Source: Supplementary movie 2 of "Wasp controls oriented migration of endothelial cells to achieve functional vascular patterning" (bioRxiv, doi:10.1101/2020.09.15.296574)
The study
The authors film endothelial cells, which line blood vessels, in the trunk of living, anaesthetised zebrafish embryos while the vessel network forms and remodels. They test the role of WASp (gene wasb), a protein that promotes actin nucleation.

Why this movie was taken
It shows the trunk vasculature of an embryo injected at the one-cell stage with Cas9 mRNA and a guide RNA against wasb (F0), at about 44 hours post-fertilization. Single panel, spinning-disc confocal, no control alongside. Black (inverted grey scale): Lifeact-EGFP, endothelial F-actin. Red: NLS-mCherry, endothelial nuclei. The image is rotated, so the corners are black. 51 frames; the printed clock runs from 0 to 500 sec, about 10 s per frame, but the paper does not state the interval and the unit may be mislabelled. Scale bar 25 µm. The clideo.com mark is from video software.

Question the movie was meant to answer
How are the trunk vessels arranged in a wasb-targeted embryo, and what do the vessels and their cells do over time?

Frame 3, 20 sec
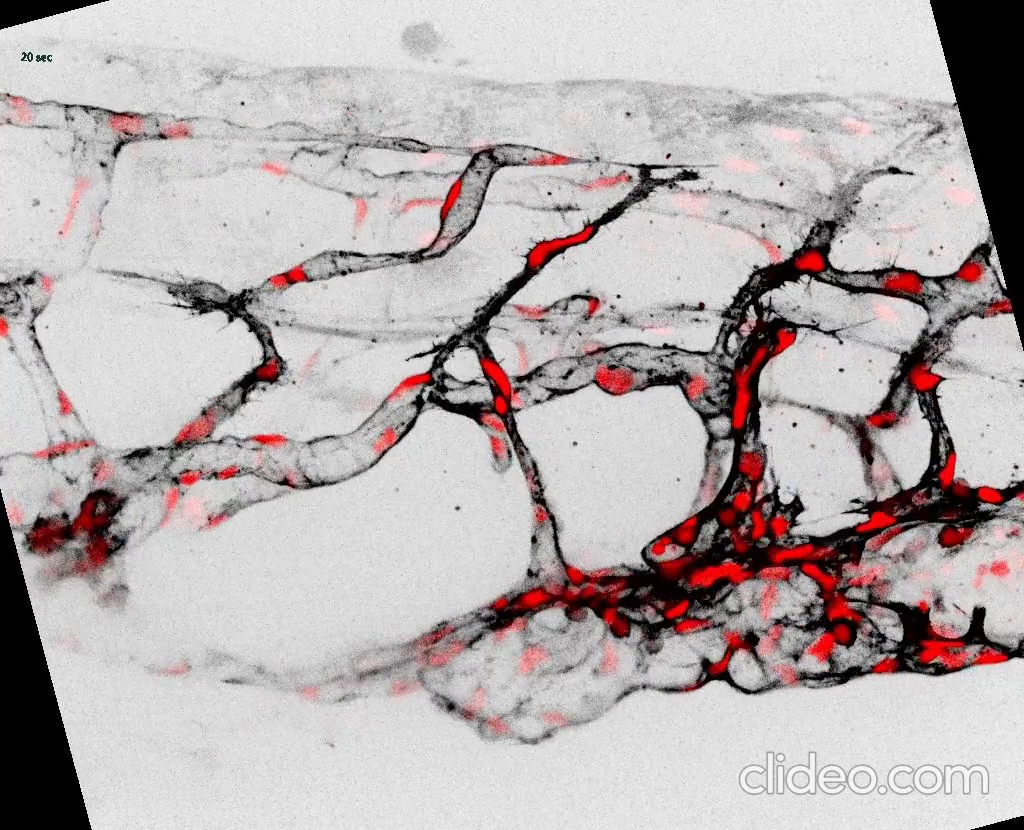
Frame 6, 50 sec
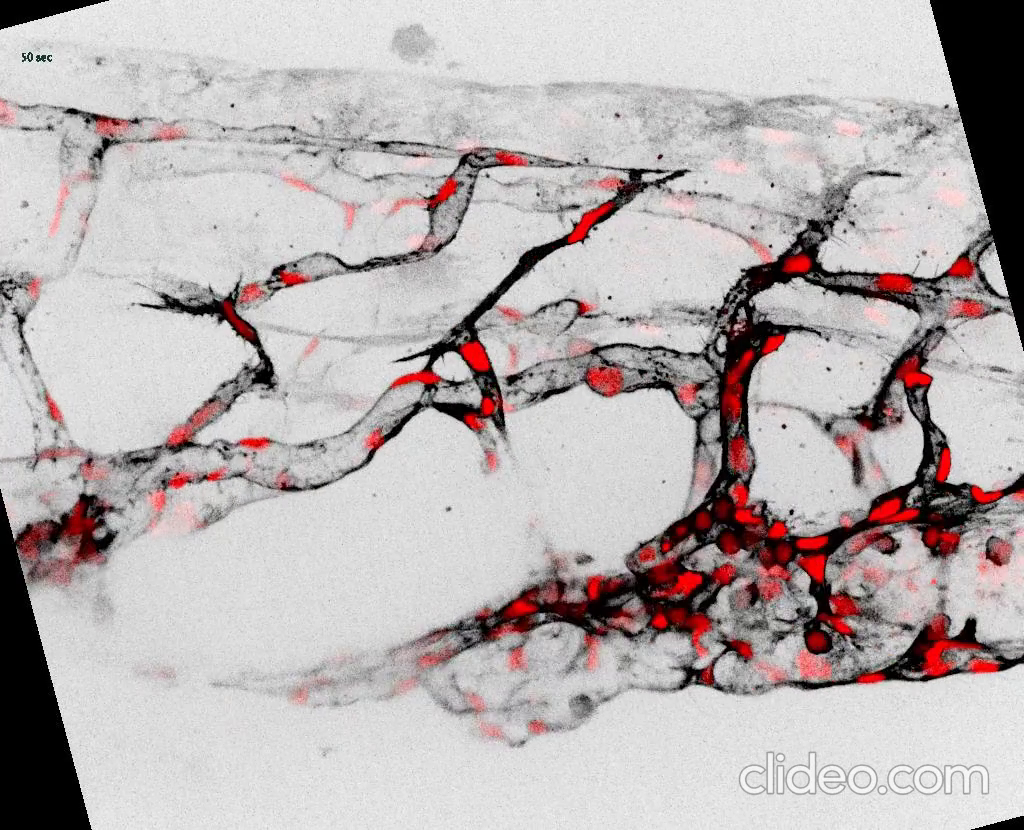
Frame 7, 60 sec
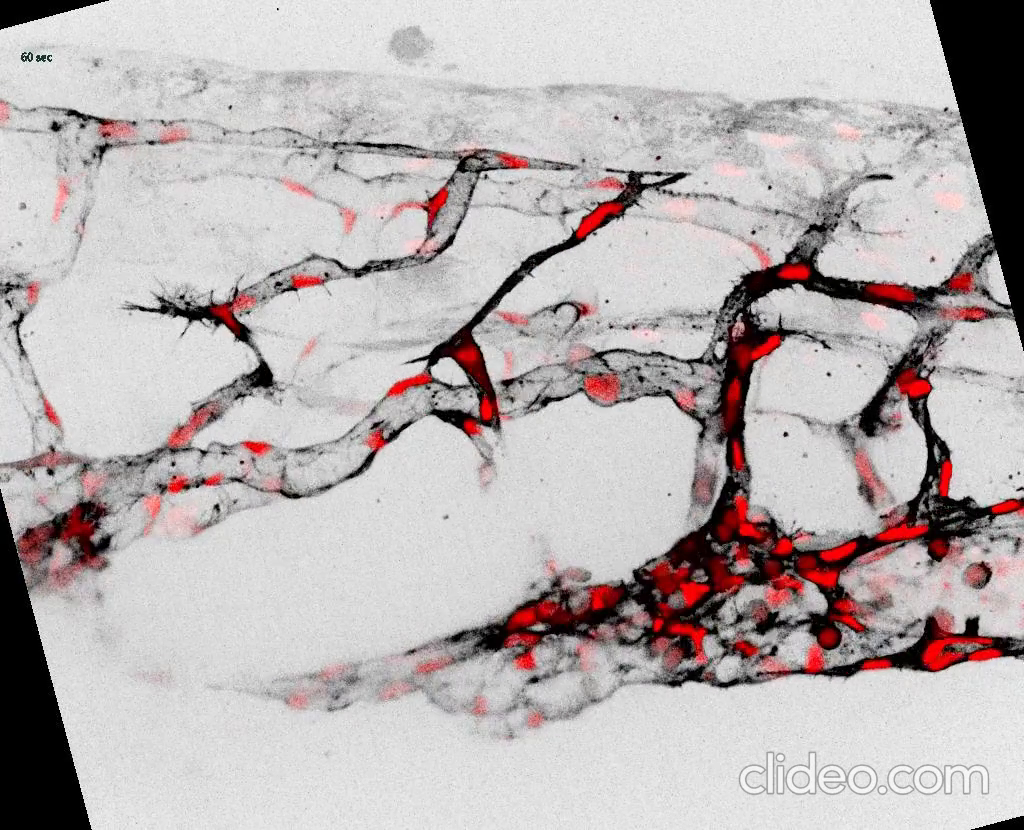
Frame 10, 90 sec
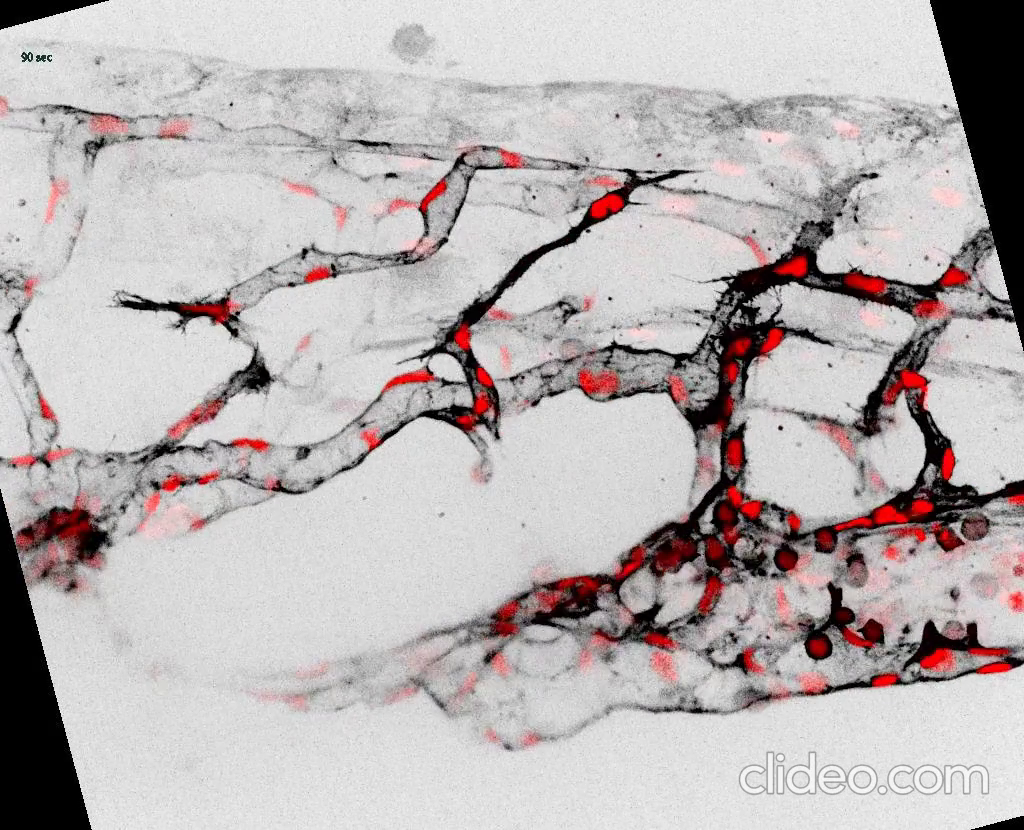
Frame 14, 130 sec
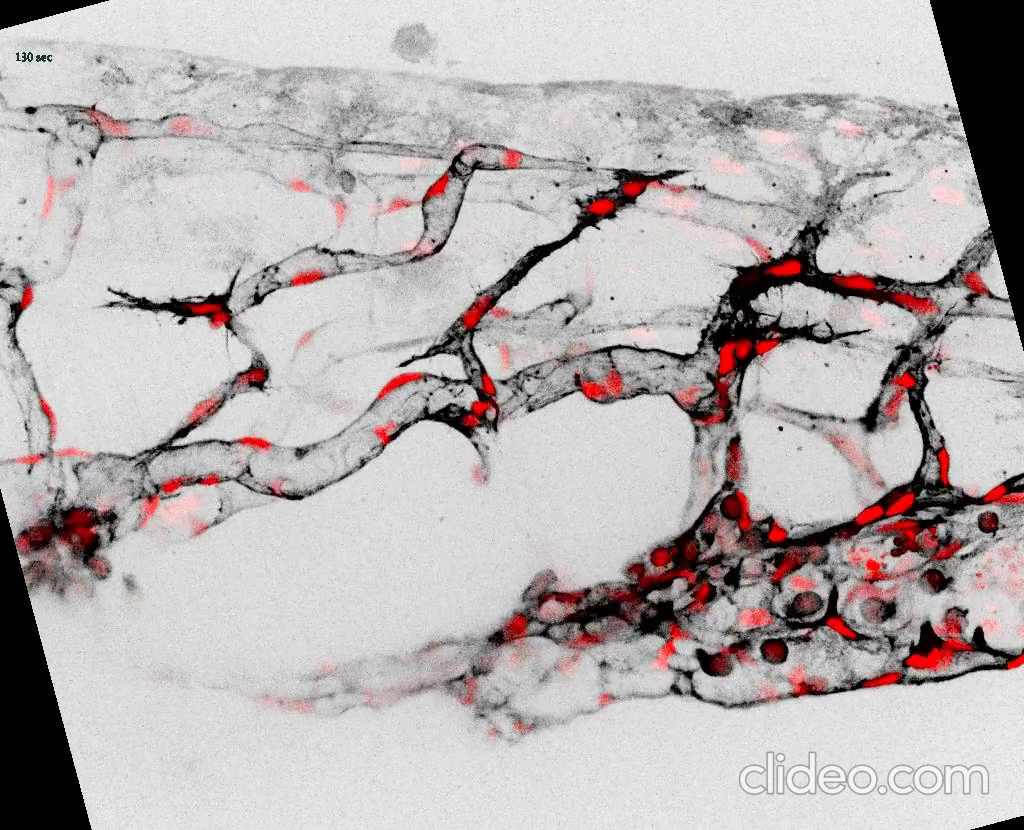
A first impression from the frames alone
Endothelial cells seem to divide in two shapes: stretched along the vessel, or rounded. Seen: in the column, mCherry fills a long, narrow stretch of cell at frames 7-9 before compact nuclei stand in a row, with little swelling. In the oblique cord, the dividing cell forms a compact bulge with a smooth tip at frames 11-12 before two nuclei separate. Known: most cells round up for mitosis, and elongated sprouting endothelial cells have been reported to divide while keeping their shape. Inference: shape or confinement before division may set the mode, which could decide whether protrusions and thin contacts survive. Whether WASp-dependent cortical actin influences rounding is untested here.

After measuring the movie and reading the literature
Dividing vessel cells swell but keep long processes
The apparent contrast between a stretched and a rounded dividing vessel cell does not hold up: the 'stretched' one is most likely two neighbouring cells dividing one after the other, and the 'rounded' one appears to keep a process about 45 µm long while it divides, a behaviour already described for sprouting vessel cells.

What cannot be tested comes first: there is no membrane label or z, so cell outlines are inferred, and no matched control, so WASp's role is untested. I examined four divisions in this movie, one in a morphant and two in a control.

The first reader saw two shapes of dividing endothelial cell: stretched along the bending column, and rounded in the oblique cord. NLS-mCherry fills the cytoplasm once the nuclear envelope breaks down, so it briefly paints the cell.

In the column, the stripe is most likely two cells. The upper nucleus disperses at frame 7 while the lower keeps a bright core; at frame 8 there are two mCherry peaks with a trough between; at frame 9 the upper part holds two compact nuclei and the lower is still diffuse; at frame 10 there are four nuclei, none of them the neighbouring vessel's nucleus. At frame 8 the lower cell has an aspect ratio of 1.6-1.8. This largely meets the reader's own refutation test. Three measurements speak against a clean verdict: the nuclei are not clearly two beforehand (three maxima with shallow dips), the lower cell is elongated at frames 7 and 9 (3.4-3.7 and 3.0), and the upper cell's body overlaps a neighbour.

In the cord, the bulge is real but not round (aspect ratio 2.75-3.0), and the process behind it turns red at frames 11-12 (median 11 and 7, against 0-2 before and after). It spans about 45 µm at frame 11, is patchy at frame 12 and barely above background at frame 13. So the cell called rounded probably reaches furthest: one of four divisions here.

The morphant division shows the same (9-16 against about 1). The two control cells bulge similarly, with reporter only in a short neck. These counts cannot say whether WASp matters.

The source paper recognises mitoses by rounding and cortical actin and plots numbers only; its published version does the same. The nearest paper I opened already reports that elongated zebrafish endothelial tip cells keep their processes and divide 'isomorphically', while less protrusive ones round up, with interphase shape setting the mode. Earlier work described rounded mitotic bodies with persisting filopodia. Nothing is left as new.

Seen: staggered nuclear dispersal, four nuclei, a transient red process. Inferred: cell outlines, two mother cells, and ten-minute frames. Untested: confinement, WASp, daughter fate. The finding as worded is a misreading of a known behaviour.

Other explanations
(1) Two true modes, elongated and rounded: one elongated cell would have to give four nuclei, which is unlikely, and the 'rounded' cord cell has the longer reach. But the lower column cell is elongated at frames 7 and 9 and the upper is unresolved, so graded differences in shape are not excluded. 0.12.
(2) Bleed-through of saturated Lifeact into red: the same black pixels read 0-2 before and after. 0.03.
(3) The red in the cord process belongs to another cell: the only other cord nucleus seen is intact at frames 11-13, but no membrane label rules out overlap. 0.1.
(4) WASp loss prevents rounding: no matched test; the same behaviour is published in wild type. 0.05.

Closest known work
Nearest: PMC7619237 (opened; Lovegrove et al., Science 2025). Zebrafish intersegmental tip cells divide 'isomorphically': elongated cells keep processes and filopodia and gather cortical actin at the widest part of the body; less protrusive cells retract and round; interphase shape sets the mode and daughter asymmetry. Same: the proposed rule, organ, species, and the bulge with an unretracted process. Differs: not a wasb study; embryos mostly 15-32 hpf, mosaic label; here wasb F0 from about 44 hpf. Nothing else is left as new.
PMC4610218 (opened; Aydogan et al. 2015): tip and stalk cells in trunk vessels round their bodies in mitosis while filopodia at the tip-cell front change little. Differs: focus on junctions and lumen.
PMC8918813 (opened): published version of the source; mitosis counts only, fewer in morphant veins.
PMC6581738 (not opened): tip-stalk decisions; background.

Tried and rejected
An automatic detector of diffuse mCherry gave many false hits at nucleus edges, so divisions were not counted movie-wide. A first box on the morphant tail included an aortic nucleus and read 23-56 in every frame; redrawn in a check. The cord box at frames 1-7 contains a passing nucleus, and the mean rises again at frames 20-23 as the lower nucleus moves up, so only frames 8-19 serve as baseline. My first statement that the control processes held no reporter was too strong: the box lay too far from the body, and a check finds signal over a short stretch. My first statement of two clear nuclei in the column before division was also too strong. Sizes in other movies are not claimed; their scale bars were not recovered. Daughter size was not measurable.

